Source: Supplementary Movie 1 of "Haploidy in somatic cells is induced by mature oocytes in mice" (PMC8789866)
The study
The authors remove the meiotic spindle from mature (metaphase II) mouse oocytes, put in a G0/G1 somatic cell, fertilise the reconstructed oocyte with sperm, and ask what happens to the somatic chromosomes and the embryo.

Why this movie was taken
It shows the procedure and the later culture, in sections with printed titles (including "Enucleatation" and "SH embryo development"; SH means somatic haploid, the authors' name for these embryos). In the manipulation, a holding pipette secures the oocyte, a laser drills the zona pellucida, an enucleation pipette takes out a little cytoplasm with the spindle, and a donor cell treated with HVJ-E (a fusion agent) is inserted. A polarized-light (Oosight) time-lapse of the oocyte is included; it can show spindles without stain. The culture section is unstained, with a well number and a clock in hours; culture images were taken every 10 min for up to 96 h. No fluorescent markers are described. Donor cell type and scale are not stated for this movie.

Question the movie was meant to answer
How is the transfer done, what can be seen in the oocyte afterwards, and how does the fertilised embryo change during culture?

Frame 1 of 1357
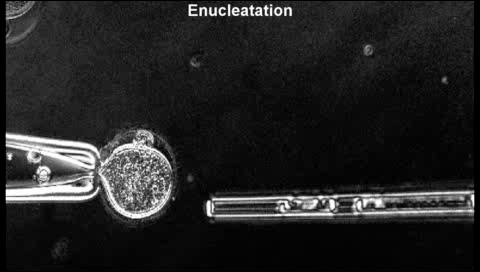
The cell held on the pipette is a mature mouse oocyte, apparently still intact and waiting for enucleation. Its cytoplasm is evenly granular, full of organelles and maternal stores, inside a smooth, unbroken plasma membrane. The zona pellucida surrounds it as a faint glycoprotein shell. A small rounded body in the space beneath the zona is most likely the first polar body, which fits an oocyte that has finished meiosis I. The oocyte comes to a point at the holding pipette, probably because suction is deforming its soft cortex, and the enucleation pipette has not yet touched it.

In mouse oocytes at metaphase II, cytostatic factor activity keeps the anaphase-promoting complex inhibited, so CDK1–cyclin B stays high and the chromosomes stay condensed on a cortical spindle, often near the polar body. Sperm-triggered calcium oscillations normally release this arrest, and half of the sister chromatids leave in a second polar body. The spindle cannot be made out here.

The experiment replaces that spindle with an unreplicated G0/G1 somatic genome. It asks whether the M-phase cytoplasm can condense those chromosomes and build a spindle around them, and whether fertilisation then makes the oocyte divide them as if in meiosis, although they have no replicated sister chromatids to separate.

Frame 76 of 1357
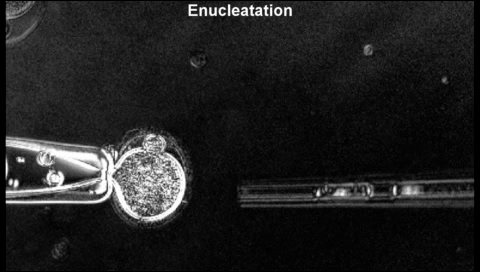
The oocyte is still intact and shows no visible response: it moves with the holding pipette as both are repositioned, and its zona, plasma membrane and evenly granular cytoplasm remain unbroken. The enucleation pipette has not touched it, and no gap has opened in the zona. Changes in brightness and sharpness come with refocusing, so they don't indicate a cytoplasmic change.

The small body beneath the zona now appears as a rounded, membrane-bound cell with its own granular contents, which strengthens its identification as the first polar body. The absence of a second one fits continued metaphase II arrest, though it is not proof. The oocyte also keeps its point toward the holding pipette, as expected if suction is still drawing on its soft cortex.

The polar body only hints at where the spindle lies, because it can drift after extrusion. The spindle itself still cannot be distinguished.

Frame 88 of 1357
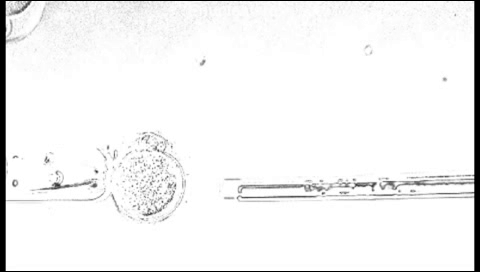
The oocyte shows no convincing response. It is still untouched by the enucleation pipette, stays tapered toward the holding pipette, and keeps its polar body pressed against it. The abrupt loss and partial return of detail affects the whole field at once, so it reflects changed illumination rather than lysis or clearing of the cytoplasm. The zona is too washed out here to judge.

Granular organelles still fill most of the oocyte, but on the side away from the holding pipette they stop short of the surface, leaving a paler rim. This could be organelle-poor cortex. In mouse metaphase II oocytes, the spindle's chromosomes induce an actin-rich cap in the overlying cortex, which excludes many organelles. However, overexposure or an optical edge effect could produce the same rim, so it does not locate the spindle. No distinct spindle is visible, and its removal has not begun.

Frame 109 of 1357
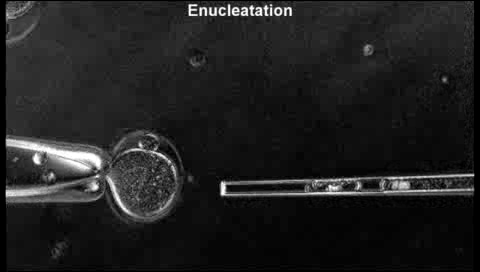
The oocyte remains whole and shows no visible response; enucleation is titled but has not begun, and the pipette stays clear of the zona. With detail restored, the zona is again a continuous shell, and the polar body sits in the space between it and the plasma membrane. The granular cytoplasm now reaches close to the membrane on the side away from the holding pipette, so the pale rim I noted earlier was probably an exposure effect, not organelle-poor cortex.

The contrast changes across the whole field, as when optics are being adjusted, perhaps for polarized light. Spindles can be seen that way because their parallel microtubules are birefringent, but a spindle viewed end-on or out of focus gives little signal. Its absence here therefore doesn't mean that the spindle has disassembled or that the oocyte has left metaphase II.

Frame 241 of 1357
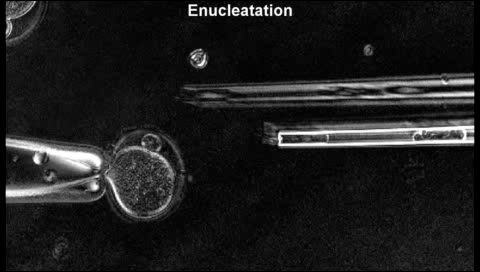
The oocyte has been entered from the side opposite the holding pipette, has lost a small plug of its contents and has survived. The enucleation pipette crossed the zona and dented the oocyte, which folded around the tip without bursting. Material from the oocyte then moved into the pipette mouth while the older granular material in the lumen slid deeper, as expected under suction. As the pipette backed out, a tapering strand stretched between oocyte and tip, then parted. Its broken end trailed from the mouth and a new packet remained just inside. Now the oocyte is rounded again, with a continuous outline and dense cytoplasm, so there was no large leak. Probably the plasma membrane stretched into a neck, pinched off and sealed.

The packet fills a narrow lumen and is at most about 2% of the oocyte's volume, so most maternal cytoplasm stays behind. It probably carries the spindle, but no spindle is resolved in either place. The polar body stayed beneath the zona, slightly shifted. If the spindle is gone, the cytoplasm should still hold high CDK1–cyclin B activity, ready to condense a somatic genome.

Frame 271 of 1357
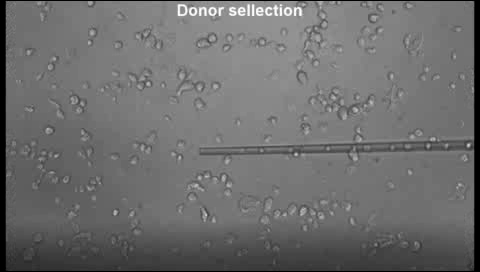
The oocyte has come off the holding pipette and rounded up, losing its point within a few frames. This supports the earlier reading that suction was drawing out its soft cortex, and suggests that its membrane and cortical tension survived the manipulation. It stays unlysed and granular, with the polar body still beneath the zona. Two small rounded bodies appear between it and the pipette mouth; they are probably cells or debris pushed out as suction was released, though oocyte fragments can't be excluded. The overlapping oocyte outlines during release come from image blending, not division.

The movie then cuts to the donor population: small, mostly rounded somatic cells, with some larger or irregular ones. Several rounded bodies already lie along the pipette's lumen, probably chosen donors. Small, smooth cells are often favoured because G0/G1 cells tend to be small, with unreplicated DNA, but an unstained outline cannot establish cell-cycle stage or cell type.

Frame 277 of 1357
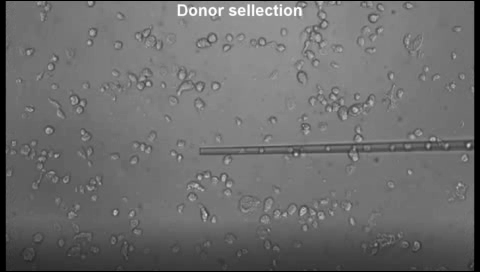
The donor cells show no visible response, and none is drawn into the pipette. The picture is held still, so unmoving cells and lumen contents say nothing about adhesion or flow; the outlines are crisper only because the image has sharpened.

That detail shows a mixed population. Most cells are small and round, as expected when detached cells lose adhesive traction and cortical tension rounds them up, while a few are elongated, and some large ones have coarse, irregular contents. The irregular ones may be damaged or a different cell type; viability can't be judged without a stain.

My earlier reading of the bodies along the lumen as probably chosen donors was too broad, because at least two straddle the pipette wall and probably lie outside it.

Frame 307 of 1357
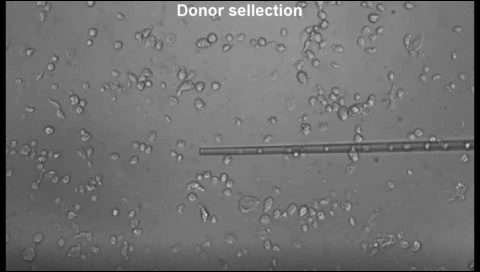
The donor cells show no visible response: the round cells, the elongated ones and the coarse, irregular ones all keep their shapes and neighbours, and none has entered the pipette. Nearly all of this stretch is one held picture, with real motion resuming only at its end, so the stillness is not evidence that the cells have settled, adhere to the dish or lie in still fluid. The lower part of the field then looks lighter only because the illumination has changed.

No donor has visibly been chosen, and nothing here distinguishes a G0/G1 cell from its neighbours. Their size and smooth outline remain the only clues, and those cannot show whether DNA has been replicated.

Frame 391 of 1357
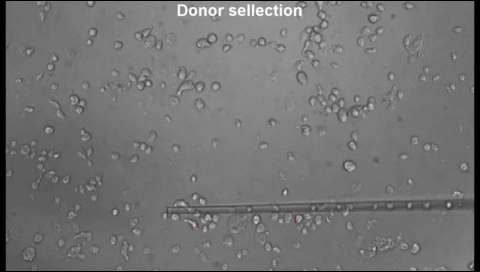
Donor cells are now being collected. Most bodies in the lumen travel with the pipette in single file, confirming that they are inside, while the larger cells that straddled its wall stay behind on the dish. Partway through the interval a small round cell touching the mouth is drawn in: it reappears just inside the lumen and moves deeper, as the file ahead of it shifts away from the mouth under gentle suction. A second small cell beside the mouth escapes capture; the pipette only hides and displaces it, and it reappears on the dish.

Where the pipette passes, nearby cells shift or bunch up, and one large cell seems to tumble. Distant cells stay still. The nearby cells therefore adhere only weakly, and direct contact or local flow moves them; none visibly crawls or bursts.

Spacing probably lets donors be delivered one at a time, so each oocyte receives a single somatic genome. A small, smooth outline still cannot prove G0/G1.

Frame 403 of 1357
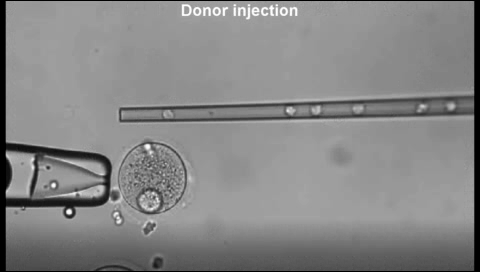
The somatic cells and the recipient oocyte are now side by side but still separate, so the oocyte's cytoplasm cannot yet act on a donor genome. Before the cut the dish of donors was a held picture, so it adds nothing about them. The cells in the lumen now stand out as small, rounded and intact; the lead one sits near the mouth, well ahead of the rest, which suits single-cell delivery.

The oocyte, unlysed and round beside the holding pipette, keeps its granular cytoplasm and a body that is probably the polar body. Whether it is the oocyte enucleated earlier can't be confirmed. A small bright body at its opposite edge could be a fragment or an inclusion; its origin is unclear.

The lead donor is about a sixth of the oocyte's diameter, under 1% of its volume, so after fusion maternal CDK1–cyclin B should dominate. HVJ-E, an inactivated Sendai virus envelope, binds surface sialic acids and fuses membranes in close contact, so the donor must be pressed against the oocyte. No contact has occurred.

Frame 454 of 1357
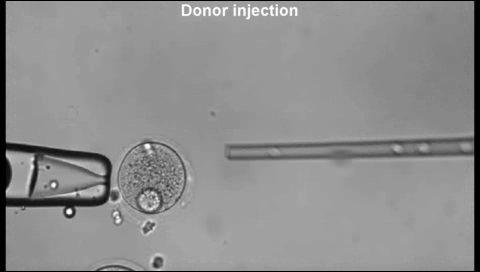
The oocyte and the donor cells show no visible response, and they have not touched, so fusion cannot have begun. Most of this stretch is a held picture; at its end the donors have only been carried to the side of the oocyte away from the holding pipette, probably to line up for entry. The lead cell and those behind it are still about as far from the pipette mouth as before, so there is no sign that they have moved along the lumen. They look fainter because the pipette has left the focal plane, not because they have lysed.

The oocyte is still round, with unchanged granular cytoplasm and its probable polar body in place. The narrow gap between it and the holding pipette is at least partly zona, so suction may be gripping the shell without drawing the cell into a point. The donor genome therefore remains enclosed in its own cell, isolated from the oocyte's M-phase kinases; chromosome condensation driven by those kinases must wait for membrane fusion.

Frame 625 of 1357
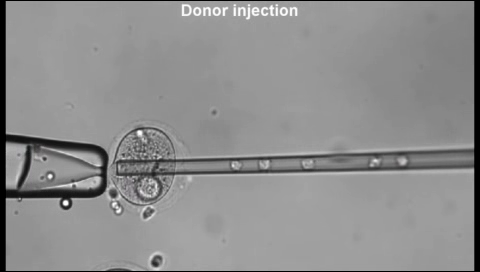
The oocyte has been entered and survives, and a donor cell is being brought against its membrane, though release is not yet resolved. Before entry, the lead donor moved gradually to the mouth with the file behind it, so the lumen was flowing outward. The pipette then crossed the zona and reached the oocyte's far side. The oocyte flattened along the pipette's axis and now bulges at the tip, where its outline becomes faint; elsewhere the outline is continuous and the cytoplasm still granular. Its membrane has probably stretched around the tip rather than torn, though the pipette may partly pass over or under it.

With the tip held at the far side, the following donors came closer to the mouth by nearly two cell widths, as expected if the lead donor is being expelled; it cannot be made out clearly against the cytoplasm. HVJ-E needs such close contact, but no fusion is visible.

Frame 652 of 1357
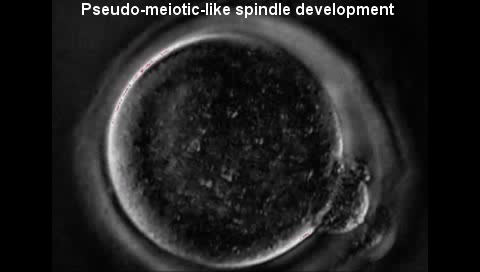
The oocyte has probably received its donor. As the pipette backed out, the lumen ahead of the next donors stayed empty, so the lead cell was left behind. Where the tip had been, against the far membrane, a finely granular rounded patch about the size of a donor is now present that was not there before entry, and it stays put. It is probably the donor, although its membrane and any fusion are not resolved. A dark, branched crease near the entry side is more likely the collapsed track of the pipette. The oocyte did not burst and now points toward the holding pipette, so suction probably shares in the bulge I attributed to the pipette tip.

The movie then cuts to polarized light, possibly of another oocyte. No distinct birefringent spindle stands out yet: the cytoplasm holds only scattered bright specks, probably vesicles or other organelles, and the bright rim comes from the cell edge or inner zona. The granular body against the oocyte is probably the polar body, but could be an unfused donor. If fusion has occurred, maternal CDK1–cyclin B should dismantle the donor nucleus and condense its chromosomes, around which microtubules could assemble; the title alone doesn't show this.

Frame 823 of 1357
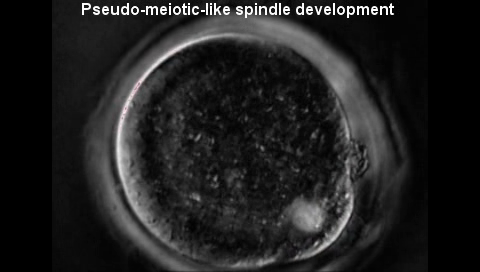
The oocyte appears to have fused with its donor and is now building a spindle around the incoming chromosomes. The granular body pressed against it merged early and quickly: the notch between them vanished and the oocyte's outline became continuous. That body was therefore more likely the unfused donor than the polar body, as I had suggested. The small crumpled remnant at the junction could be leftover membrane or polar-body material.

After a lag, a faint birefringent patch appears inside the oocyte near the fusion site, then brightens and enlarges, as expected if microtubules are accumulating and aligning. Maternal CDK1–cyclin B has probably dismantled the donor nucleus and condensed its chromosomes, with Ran-GTP around them promoting microtubule assembly. Focus drift could contribute, but nearby cytoplasm stays similarly sharp. No chromosomes or clear poles are resolved.

The cortex beside the patch roughens, then bulges outward, possibly through chromatin-induced actin remodelling. It shows no constriction, so this is not polar-body extrusion.

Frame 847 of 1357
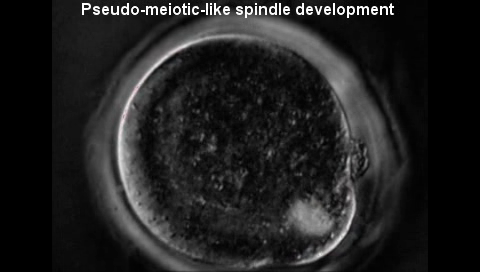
The oocyte is enlarging and reshaping its new spindle. The compact, roundish birefringent patch grows steadily into a broader oval, with its long axis running roughly toward the bulging cortex. It spreads without becoming clearly brighter, so microtubules are probably being added and slid outward rather than simply packed more tightly. In mouse oocytes, kinesin-5 pushes antiparallel microtubules apart and helps turn a ball of them into a bipolar spindle. That could work here too, although each unreplicated chromosome lacks a sister to pull against, so normal bi-orientation and a tidy metaphase plate are not expected. Focused poles and chromosomes remain unresolved, and rotation of the spindle could account for part of the shape change.

The bulge persists and its boundary beside the crumpled remnant becomes a sharper notch, which fits continued cortical remodelling near chromatin. The spindle stays whole inside the oocyte and no neck forms beneath it, so there is no sign of anaphase or polar-body extrusion.

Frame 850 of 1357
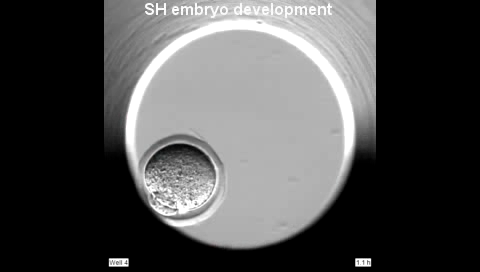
The reconstructed egg is still a single cell early in culture; the movie has cut from spindle assembly, so sperm entry and any division of that spindle are not shown, and this may be a different cell. An intact zona surrounds one rounded, granular cell with no cleavage furrow and no pronucleus that can be made out. That suits an early zygote, since mouse pronuclei usually become visible several hours after sperm entry, though the clock's zero point is not stated.

If fertilisation worked, as the title implies, sperm PLCζ should have set off calcium oscillations that let the anaphase-promoting complex destroy cyclin B. The unreplicated somatic chromosomes have no sister chromatids to part, so whole chromosomes would be shared between the egg and a pseudo-polar body. In related transfers, activated without relying on this movie, that sharing was random for hybrid donors but better than chance for inbred ones, with all 20 pairs parted correctly in 10 of 53 embryos (PMC10923512).

Small rounded outlines are squeezed between the cell and zona at one edge. They could be polar bodies, including a newly extruded one, or fragments left by manipulation; without their DNA visible, they do not prove that the somatic genome was halved.

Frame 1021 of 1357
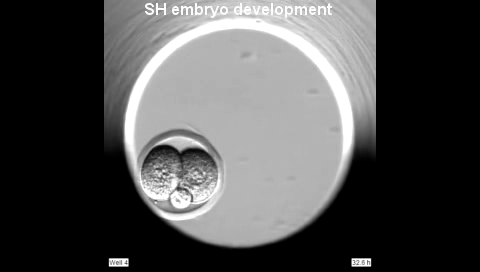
The egg has left meiosis, formed nuclei and completed its first cleavage. At first its border with the flattened body beneath the zona is hard to trace, but by 2.6 h they are clearly separate, which would fit late extrusion of a pseudo-polar body. A small nucleus-like structure appears near that body by 3.3 h and a larger one farther away by 4.1 h. These are probably pronuclei, the near one perhaps somatic and the larger perhaps paternal, but origin and ploidy need labels.

The two move together toward the centre by about 9–10 h, as pronuclei do in mouse zygotes (PMC7864974). The last clear nuclear outline vanishes between 11.6 and 12.3 h, as at nuclear envelope breakdown, and the egg splits between 13.8 and 14.6 h into two similar blastomeres. Both show nuclei from about 17 h. Balanced chromosome segregation remains unproven.

The probable polar body rounds up and settles in the cleft without dividing. The embryo then stays two-celled to 32.6 h, a pause normal mouse embryos also make, with a long G2 and the major wave of genome activation, so this isn't yet evidence of arrest.

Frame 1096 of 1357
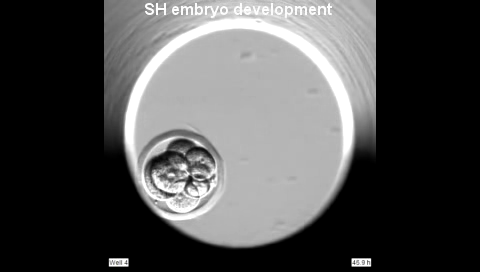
The embryo has left its long two-cell pause and is cleaving again, one blastomere ahead of the other. The leader loses its nucleus by 33.3 h, furrows at 34.1 h and has divided by 34.8 h while its sister is still whole. The sister's nucleus fades by 35.6 h and a second outline shows behind it by 36.3 h; its two daughters, stacked along the viewing axis, are plain by 37.8 h, making four cells. The first lag is therefore only about 1.5–2 h. The leading pair starts the next round: one daughter has divided by 44.6 h, the other by about 45.4 h, giving probably six blastomeres. The lagging pair shows no clear division by 46.9 h, so the timing difference persists.

Nuclei reappear between divisions while the cells get smaller inside an unchanged zona, as expected of cleavage without growth. In mouse, blocking transcription arrests embryos at two cells, so this progress suggests that genome activation was sufficient. It doesn't show balanced chromosomes, since aneuploid embryos can also cleave.

The probable polar body stays wedged among the blastomeres. Cell boundaries remain rounded, so E-cadherin-dependent compaction hasn't begun.

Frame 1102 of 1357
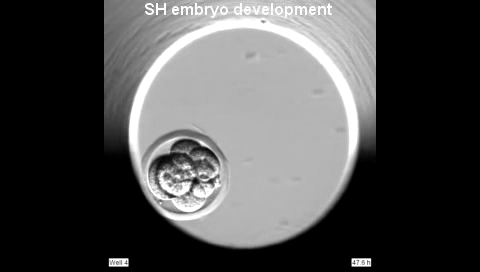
The embryo shows no new division and still has about six blastomeres. The nearer of the two lagging cells keeps its nucleus-like spots, including dark, probably nucleolar ones, at 47.6 h, so it is most likely still in interphase; its nucleus would be expected to vanish before it cleaves. A rounded lobe overlaps its upper margin, but the same outline was already there at 46.9 h, so it is probably the edge of a neighbouring blastomere shifting slightly over it rather than a new daughter.

Its partner, the crescent behind it, shows no clear division either. The lagging pair is now more than two hours behind the leading pair in its third cleavage, longer than the 1.5–2 h between the two earlier divisions. A lengthened cell cycle or late entry into mitosis could explain this, and chromosome imbalance is possible but not visible. A delay of this size is not yet an arrest. The other blastomeres keep their rounded, separate outlines, with no compaction yet.

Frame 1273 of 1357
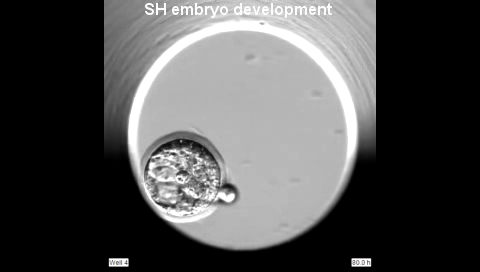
The embryo has compacted and become a blastocyst. The lagging pair first catches up: its nearer cell loses its nuclear detail by 49.1 h and has divided by 49.9 h, giving probably about eight cells by 51 h. Blastomeres stay rounded to 55.1 h, begin to flatten together at about 56 h and form one lumpy mass by 63.4 h. In mouse, E-cadherin adhesion and actomyosin tension do this. The small round body left outside can be followed from the cleft between the first two blastomeres, so it is probably the polar body rather than an excluded blastomere.

Between 70.1 and 74.0 h the mass swells to fill the zona, and a smooth, paler region opens on one side. This is probably the blastocoel, filled as trophectoderm pumps sodium and draws in water behind tight junctions. Inner cell mass and trophectoderm cannot be assigned confidently.

The swelling flattens the body against the zona, and by 74.8 h a bright round body has emerged there, then moves further out. Pressure is probably expelling the polar body, or a bleb, through the laser-drilled gap; this is not full hatching. Blastocyst formation doesn't establish normal ploidy.

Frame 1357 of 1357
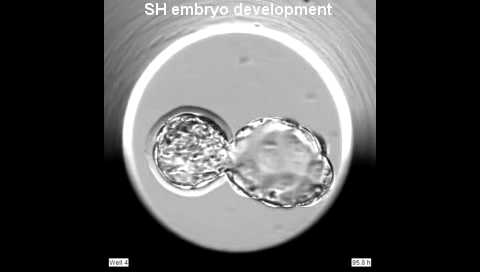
The blastocyst is now hatching through a narrow gap, probably the laser-drilled hole. By 83.0 h a thin-walled lobe has followed the bright body out of the zona. It draws back slightly by 85.3 h, perhaps a brief partial collapse, then enlarges. When the embryo shifts between 90.5 and 92.8 h, a tight neck comes into view joining the two parts; at 95.8 h the outer lobe is the larger, but hatching is incomplete.

The lobe's clear interior and thin, scalloped wall fit fluid-filled blastocoel lined by trophectoderm, whose sodium transport and tight junctions would sustain the pressure. The zona doesn't visibly thin, so expansion is probably relieved through the gap rather than by stretching the shell. The granular part inside may include inner cell mass, but lineages remain unresolved.

The bright body rode the lobe's leading edge, supporting earlier expulsion, then is lost from view. Hatching shows a working epithelium, not correct ploidy or capacity for full-term development.

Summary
The system uses metaphase II cytoplasm to act on a somatic genome, then tests whether the fertilised egg can develop. By frame 241 an oocyte had been entered, had lost a small plug of its contents (at most about 2% of its volume) and had resealed without lysing; that the plug held the spindle is inferred. One donor cell was seen entering the pipette (frames 346–349), and one was probably left against an oocyte's far membrane by frame 649. In polarized light (frames 652–847, no clock), a body merged with the oocyte, then a birefringent patch appeared and grew into an oval. Maternal CDK1–cyclin B had probably condensed the donor chromosomes, and microtubules assembled around them.

In culture, a one-cell egg (1.1 h) showed two nucleus-like structures by 4.1 h. They came together, the last disappeared between 11.6 and 12.3 h, and the egg became two-celled between 13.8 and 14.6 h. It paused there to at least 32.6 h, then cleaved asynchronously to four cells by 36–38 h, about six by 45.4 h and probably eight by about 51 h. It began compacting around 56 h, formed a probable blastocoel by 74.0 h, and was hatching through a narrow gap at 95.8 h. Different sections may show different oocytes, and parts of the manipulation sections are held still pictures.

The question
The movie answers it partly. The manipulation is clear in outline: removal of a plug from the oocyte (frames 193–241), donor collection (307–391) and donor insertion (454–652). Laser drilling is not seen, the spindle is not resolved in the plug, and donor release is only inferred from the file of donors and a donor-sized patch left behind. Afterwards, polarized light shows apparent fusion and a growing spindle-like birefringent patch (652–847), but no chromosomes or clear poles. Embryo development is clearest (850–1357): pronuclear approach, cleavage, compaction, blastocyst formation and incomplete hatching. Sperm entry and division of the new spindle are not shown. The movie therefore cannot tell whether somatic chromosomes were halved, which genome each nucleus held, or whether the embryo was diploid. One embryo says nothing about success rate.

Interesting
1. The cortex beside the new spindle roughened and bulged without constricting (frames 652–847). Somatic chromatin may signal to cortical actin as meiotic chromosomes do; in mouse eggs even DNA-coated beads induce an actomyosin cap, and the cap can protrude (PMC3179692). I am moderately sure of the bulge, less of its cause, since recent fusion could also deform the surface. Image actin, DNA and tubulin live, with Ran or Arp2/3 inhibited.

2. One two-cell blastomere divided by 34.8 h and the other about 1.5–2 h later, but in the next round the gap widened: the leading pair divided by 44.6 and 45.4 h, and a lagging cell only by 49.9 h. Unequal chromosome inheritance could cause this, but normal mouse embryos also cleave asynchronously; in other work asynchrony at the 4–8-cell stage went with later loss (PMC9174281). Confidence in the lag is high, in its cause low. Track H2B in SH and control embryos, then sequence single blastomeres.

3. The probable polar body stayed outside the compacting mass, was flattened against the zona as the blastocyst swelled, and a bright body left there between 74.0 and 74.8 h, ahead of the hatching lobe. A manipulation hole may therefore let early blastocyst pressure expel the pseudo-polar body and open the path for hatching. Confidence is high that the round body predates compaction, moderate that it is what left, since a trophectoderm bleb is possible. Label its membrane and DNA, and compare embryos with the hole placed elsewhere.

